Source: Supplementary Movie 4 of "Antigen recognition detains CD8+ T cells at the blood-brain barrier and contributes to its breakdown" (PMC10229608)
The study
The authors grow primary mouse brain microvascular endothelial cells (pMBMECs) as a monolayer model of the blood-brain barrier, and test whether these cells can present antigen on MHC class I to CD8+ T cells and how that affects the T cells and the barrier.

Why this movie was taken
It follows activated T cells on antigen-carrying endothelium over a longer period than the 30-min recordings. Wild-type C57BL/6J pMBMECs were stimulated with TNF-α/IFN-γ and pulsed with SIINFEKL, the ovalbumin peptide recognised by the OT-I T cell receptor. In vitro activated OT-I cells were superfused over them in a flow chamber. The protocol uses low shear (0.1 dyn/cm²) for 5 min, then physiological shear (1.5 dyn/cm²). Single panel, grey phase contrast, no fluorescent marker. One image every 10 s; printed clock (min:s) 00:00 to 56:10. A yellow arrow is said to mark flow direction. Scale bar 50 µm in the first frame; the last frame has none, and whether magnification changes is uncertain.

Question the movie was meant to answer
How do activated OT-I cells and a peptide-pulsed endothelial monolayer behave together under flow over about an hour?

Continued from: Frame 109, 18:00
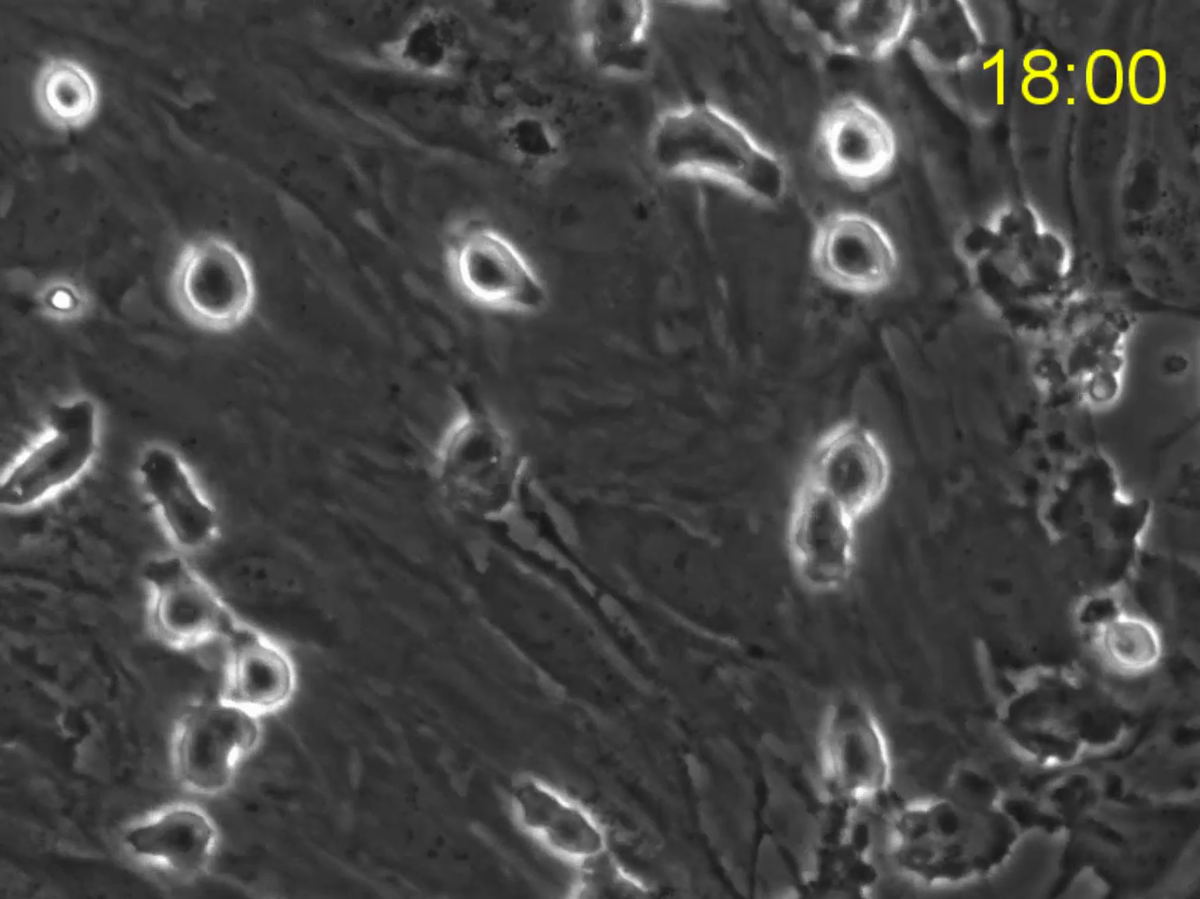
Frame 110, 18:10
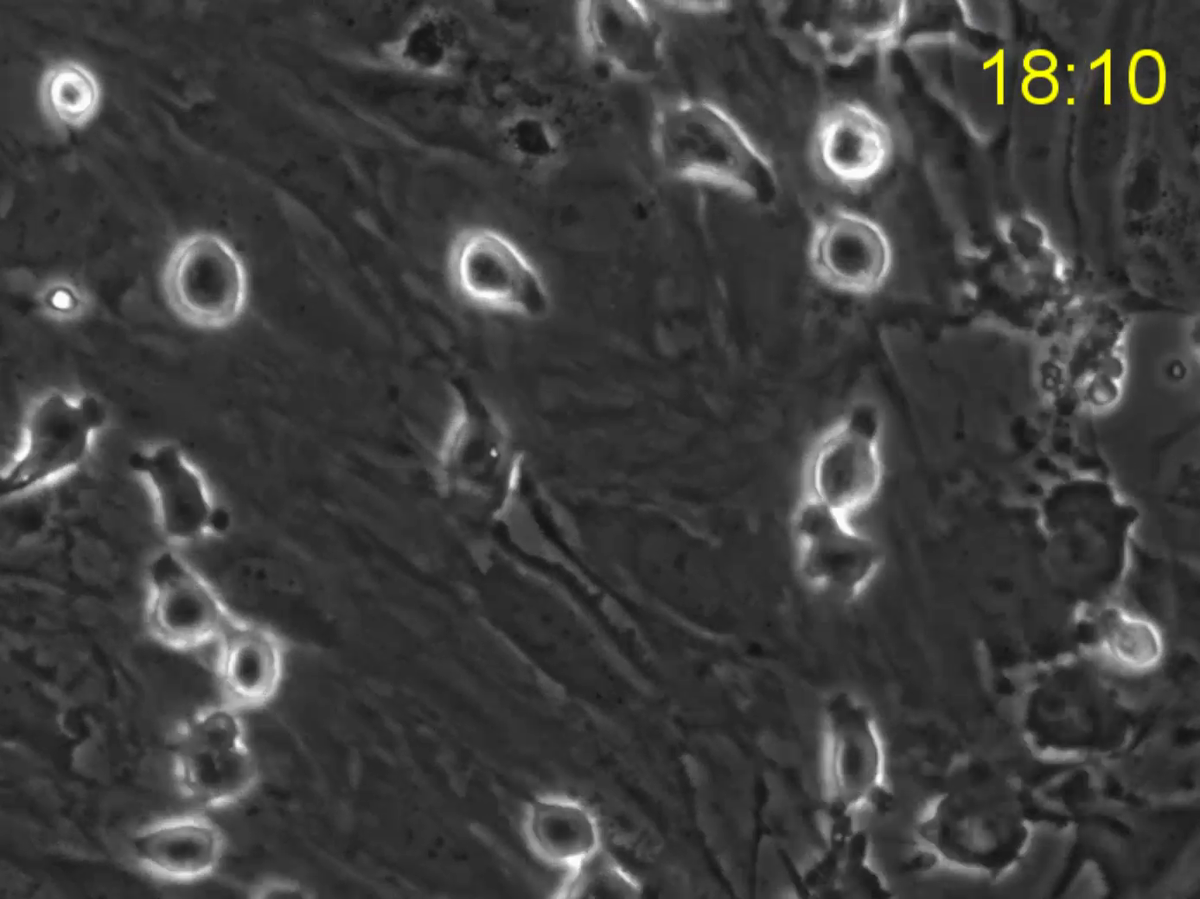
The endothelium has lost continuity beyond the original injury, but not necessarily within ten seconds. Recording probably paused between 18:00 and this image: the whole field dims by about 9%, fine texture softens, and the cells differ by about as much as they usually do over a minute, so the rate of these changes is unknown.

Across that break, the sheet beside the blebbed remnant has come to end at a sharp edge facing a smooth, probably bare area. Near the upper-right T cells, another border has pulled into an angular opening, and the cleft beside the central T cell has widened into a smooth wedge. Smooth-edged openings beside granular decay suggest that a tensioned sheet draws back once dying cells or their junctions give way, perhaps helped by shear; T-cell crossing could also prise the central border apart.

The attached OT-I cells hold their sites but have new shapes. In the left cluster, one carries rounded dark knobs at both ends and another is lobed, while the peanut-shaped lower-middle cell has rounded up. These are probably actin-driven probes or blebs. The T cell that went dark at lower right is still a broad, flat body, and the rosette beside the remnant has broken into smaller fragments, so it may include dying endothelium.

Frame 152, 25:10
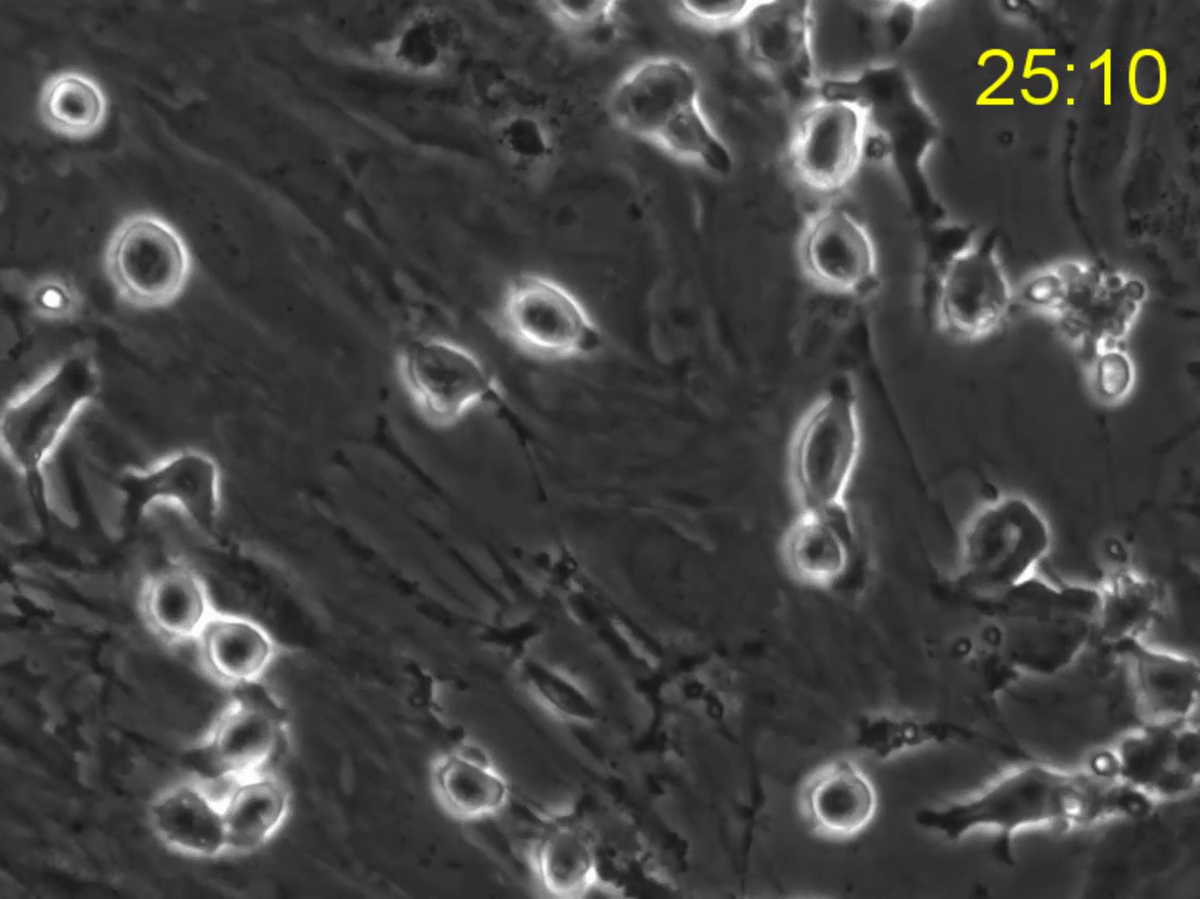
The monolayer is now coming apart on a larger scale, and the loss has reached its centre. On the right, the sheet retracts until a broad, smooth, probably bare area separates the blebbed remnant from a dark strand running up to the T cells; at lower right, ragged patches shrink into narrow, branched bodies. Below the central T cell, the cleft is replaced from about 21:40 by thin threads and dark granules, and by 25:10 fragments extend toward the lower-middle T cells. The threads look like retraction fibres, left where contracting endothelial cells remain anchored. Direct killing probably starts this, with lost junctions, tension and shear spreading it.

Retracting endothelium also appears to uncover T cells. Between 20:30 and 21:10 the central T cell regains a bright rim and becomes compact, still tied to a thread, so it did not stay beneath the sheet as I suggested. The T cell that went dark at lower right regains a bright rim between 19:30 and 20:10 as the film around it draws back, and a second dark body above it does so by 23:50. Both had survived for minutes as flat, dark bodies, so they were probably under or spread within the failing sheet rather than dying.

Most T cells remain attached, shifting by up to about one cell diameter, so barrier loss has not released them from the surface.

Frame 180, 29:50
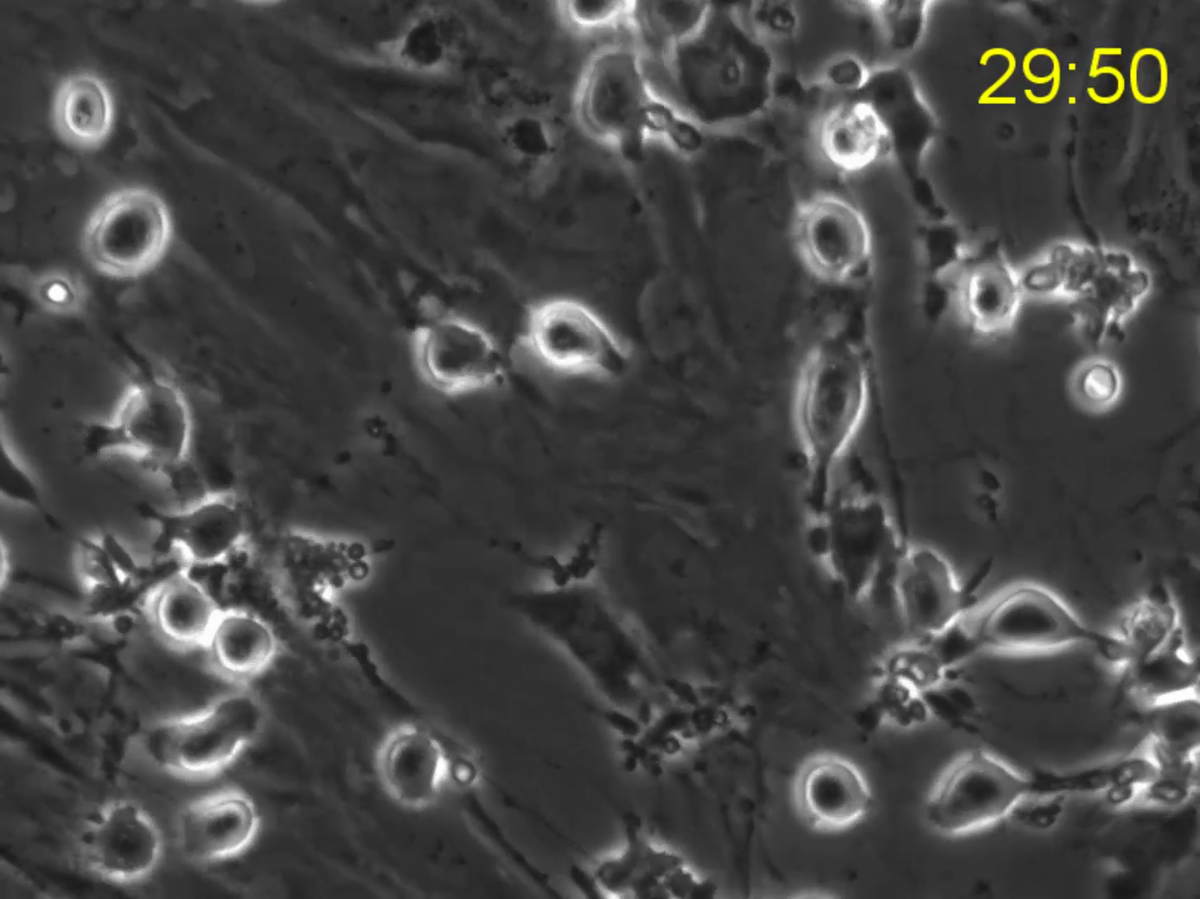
The endothelium's central wound has become a broad gap, and its tissue is separating under its own tension. A smooth, probably bare area opens above the lower-middle T cell by 26:00 and widens steadily. Its upper rim thins into a dark bridge that gives way between 29:00 and 29:50. One end withdraws toward the lower right while the other collects as blebs beside the left T-cell pair. Withdrawal in opposing directions favours contractile recoil over flow alone, and the beading and blebs fit apoptotic fragmentation, probably after cytotoxic attack. Endothelium at the left margin frays too.

Most T cells stay attached and active. The lower left cluster separates, and an elongated neighbour crawls about one to two cell diameters. The lower member of the right-hand pair darkens and flattens from about 27:30, probably spreading on or under remnants. Since a ragged lower-right body draws into a smooth teardrop, I may have misassigned some T cells and shrinking endothelium there.

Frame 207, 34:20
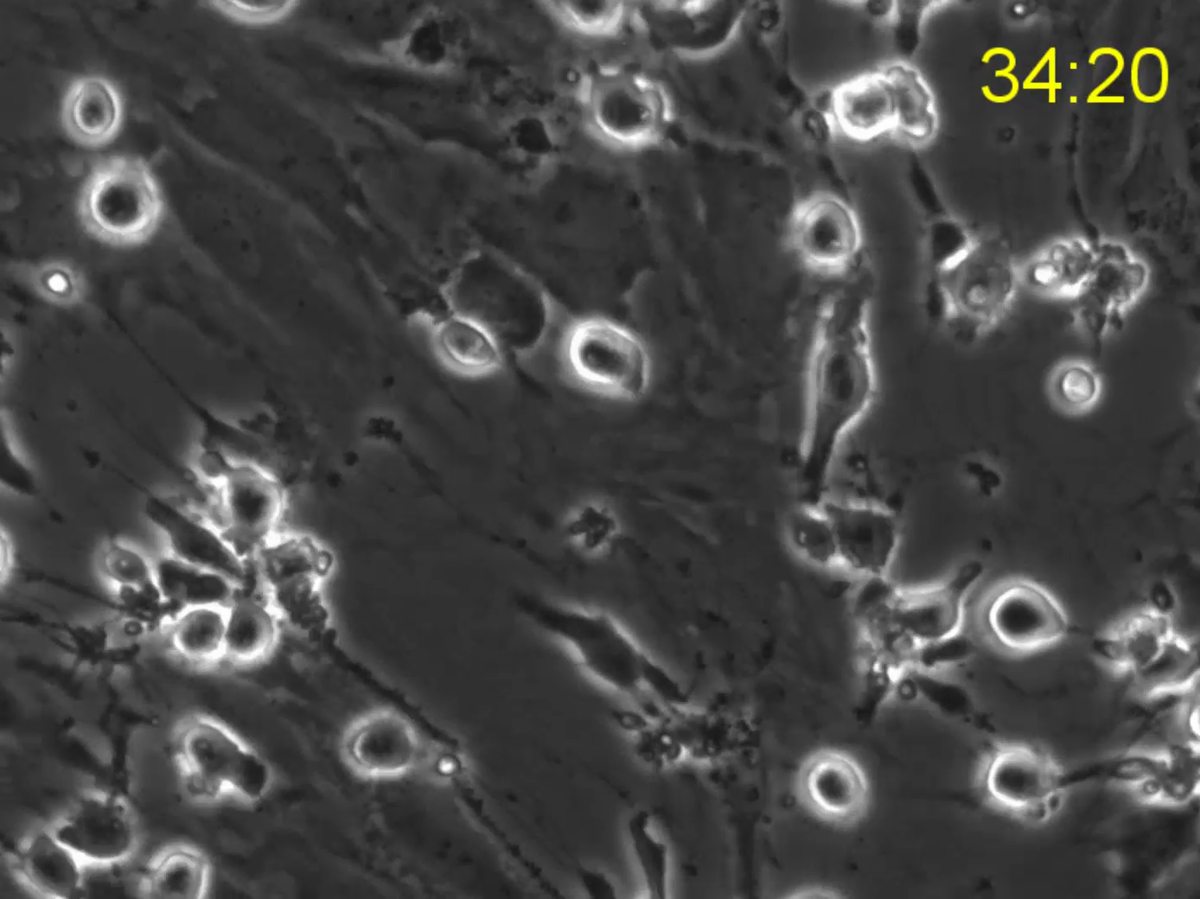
The endothelial remnants are still contracting, while one T cell may be starting to cross where the sheet survives. Beside one of the two central T cells, a smooth, dark, sharply edged lobe emerges from about 31:20 and broadens as its bright body shrinks to a small oval. This paired change fits a cell pushing beneath the endothelium, but a thin lamella spread on top or an opening in the sheet could look similar, and the cell has not fully disappeared.

Around the main gap, the broad endothelial island narrows to a spindle by 32:00, mostly detached from a small blebbed cluster, and the loose debris beside the left cluster compacts. Residual actomyosin contraction in dying cells probably drives both.

Another T cell crawls nearly two diameters to join that cluster, so some OT-I cells remain motile; debris or exposed matrix may guide it. Two teardrop-shaped bodies at lower right round up, while a bright cell beside the oldest remnant turns dim and granular, either spreading or dying.

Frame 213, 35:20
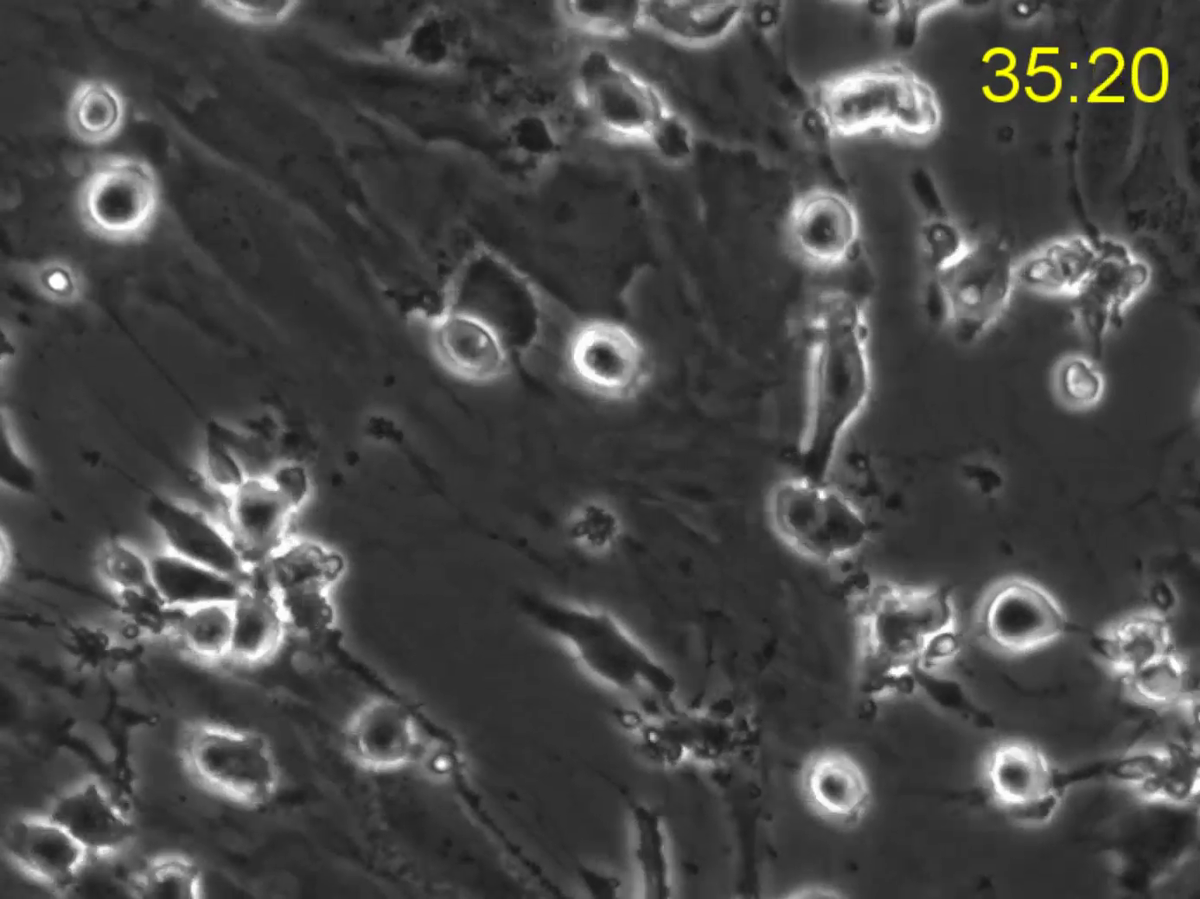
The damaged endothelium on the right is still being pulled apart, now at one of its last links. The paired dark body below the spindle-shaped remnant is joined to the ragged mass beneath it at 34:20. By 34:50 that link thins to granules, and the body draws up and rounds against the spindle while the lower mass shortens its arms, one becoming a bright, bleb-like vesicle by 35:00. Shortening toward both sides fits contraction in dying endothelial cells whose anchors are failing, although T cells may be mixed into these bodies.

The possible crossing beside the central pair has not advanced: the bright body enlarges slightly while the dark lobe narrows. That weakens my earlier reading and suggests a paused or retracting protrusion.

Other OT-I cells remain active. Above the central sheet, a round, spiky cell elongates and extends a dark knob, while a lower-left cell withdraws its knob and becomes oval. In the left cluster, the two lower round cells dim and flatten, probably spreading. The broad central gap hardly changes.

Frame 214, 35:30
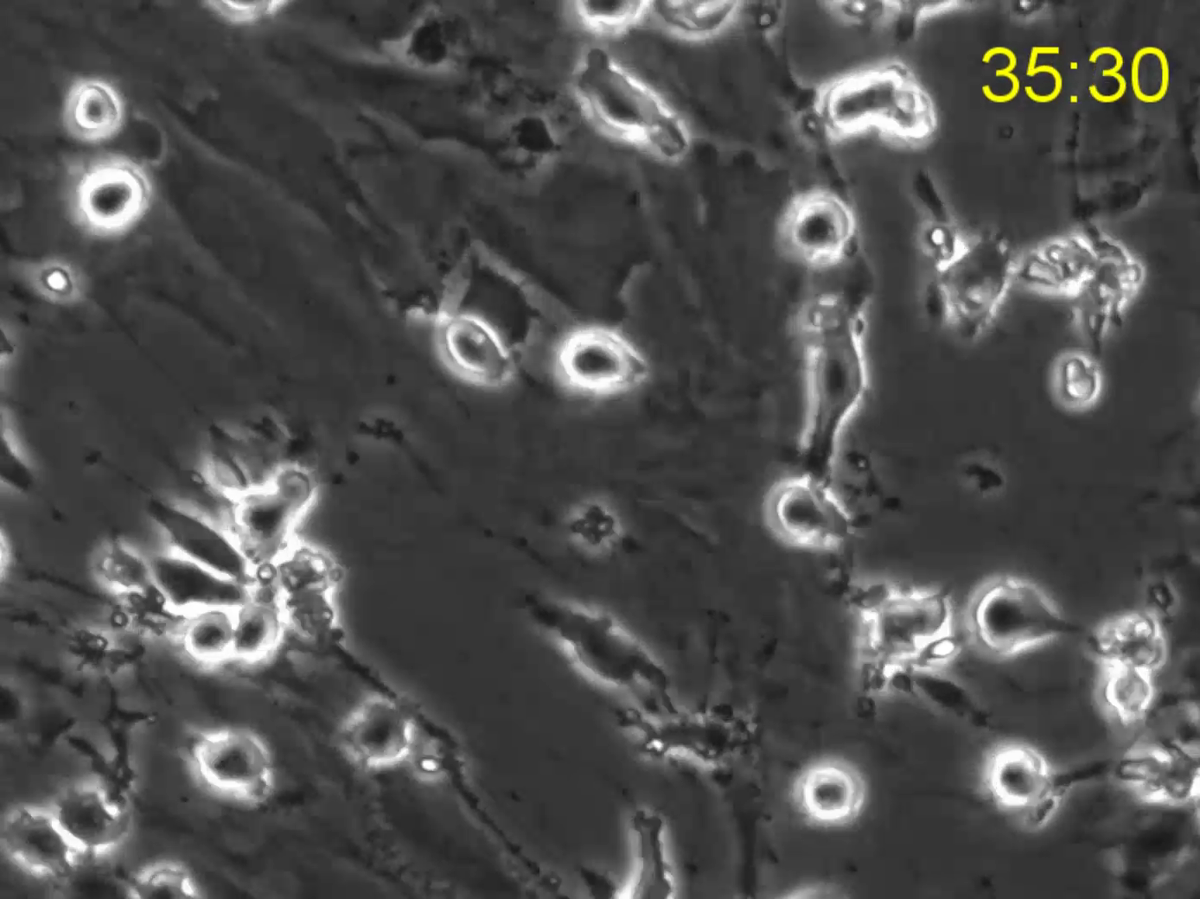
The OT-I cells and endothelial remnants show new shapes, but this image probably follows another pause in recording. Background brightness rises by about 11%, halos strengthen across the field and the cells differ by about as much as they usually do in most of a minute, so nothing here can be timed to ten seconds. The main wound is almost unchanged across the break.

The paired dark body below the spindle-shaped remnant has become compact and round, with a bright rim and a dark tapered side. It now resembles the nearby T cells, so part of what I called dying endothelium may be an OT-I cell attached to a remnant; a rounding endothelial fragment would look similar. At lower right, a rounded body has become a teardrop, with a broad dark cone along the strand joining it to a blebbed cluster. It may be extending along that strand or being pulled by it. The cluster's lower vesicle has a narrower neck, consistent with continued blebbing.

Elsewhere, the right-hand central cell tapers to a point, and the spiky cell has drawn its knob into an elongated body. The two lower left-cluster cells look rounder and brighter, but so do many others, so this does not test whether they had spread. The possible crossing gains no support, since its dark lobe is smaller and angular.

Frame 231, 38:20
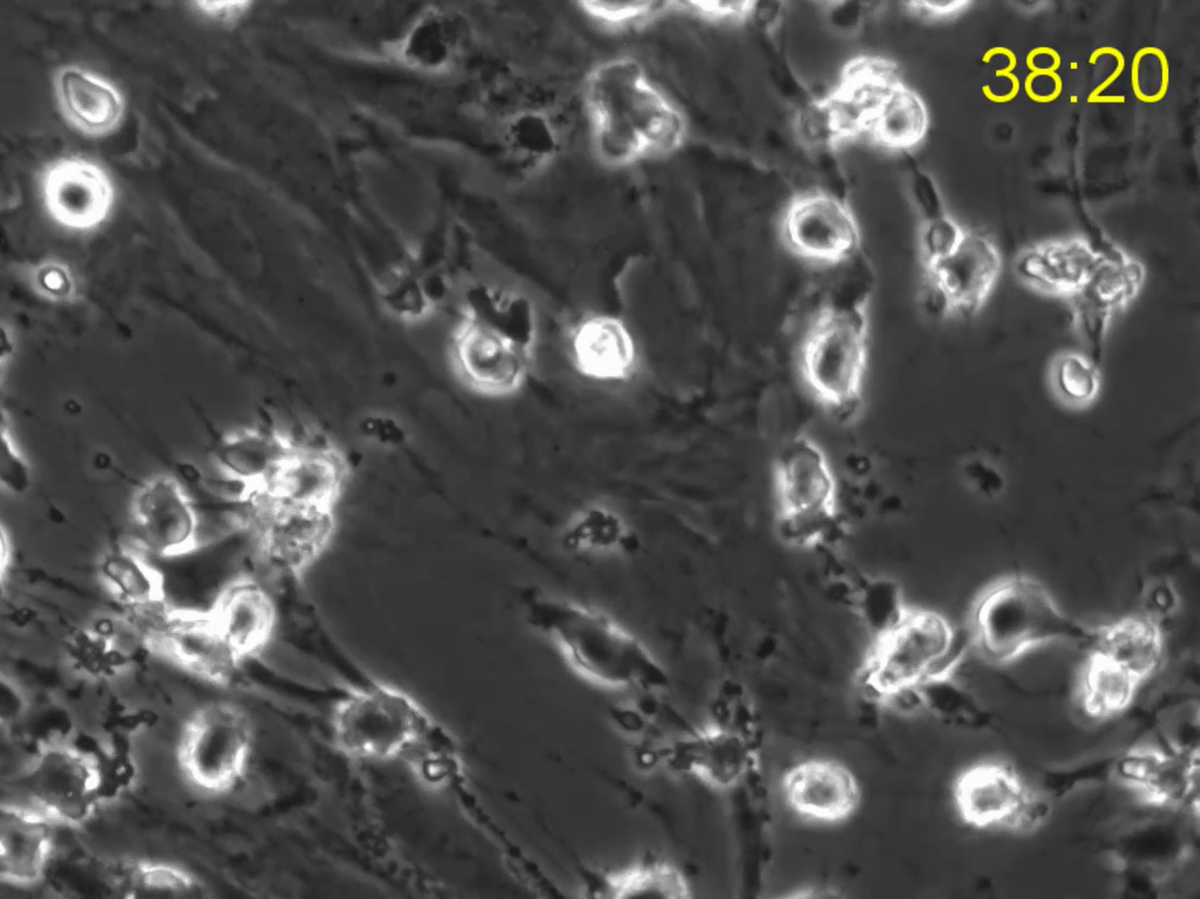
The dying endothelium is breaking into separate clumps, and my possible crossing beside the central pair now looks wrong. By 36:30 its smooth dark lobe breaks into a ragged piece beside the bright cell, and dark beads collect at the opposite edge. The lobe was therefore more likely a contracting endothelial fragment, or an opening, than a T cell sliding under intact sheet.

Endothelial recoil continues elsewhere. The right-hand spindle shortens by about a third once its tail parts from the paired body, which turns dim and granular; that weakens my OT-I reading of it. The left cluster pulls open after 36:30 into a blebbed mass, a rounded dark cell and a lower group, leaving taut strands to a neighbouring cell.

Some attached cells round up. The right-hand central cell loses about a quarter of its outline between 35:30 and 37:00 and becomes uniformly bright, while the elongated cell above the sheet shortens and turns lobed and granular. These cells may be dying or loosening, but the evidence is weak: several round cells lose part or all of their dark centres in the same image at 36:20, which points to a focus step or short pause, and transient rounding remains possible.

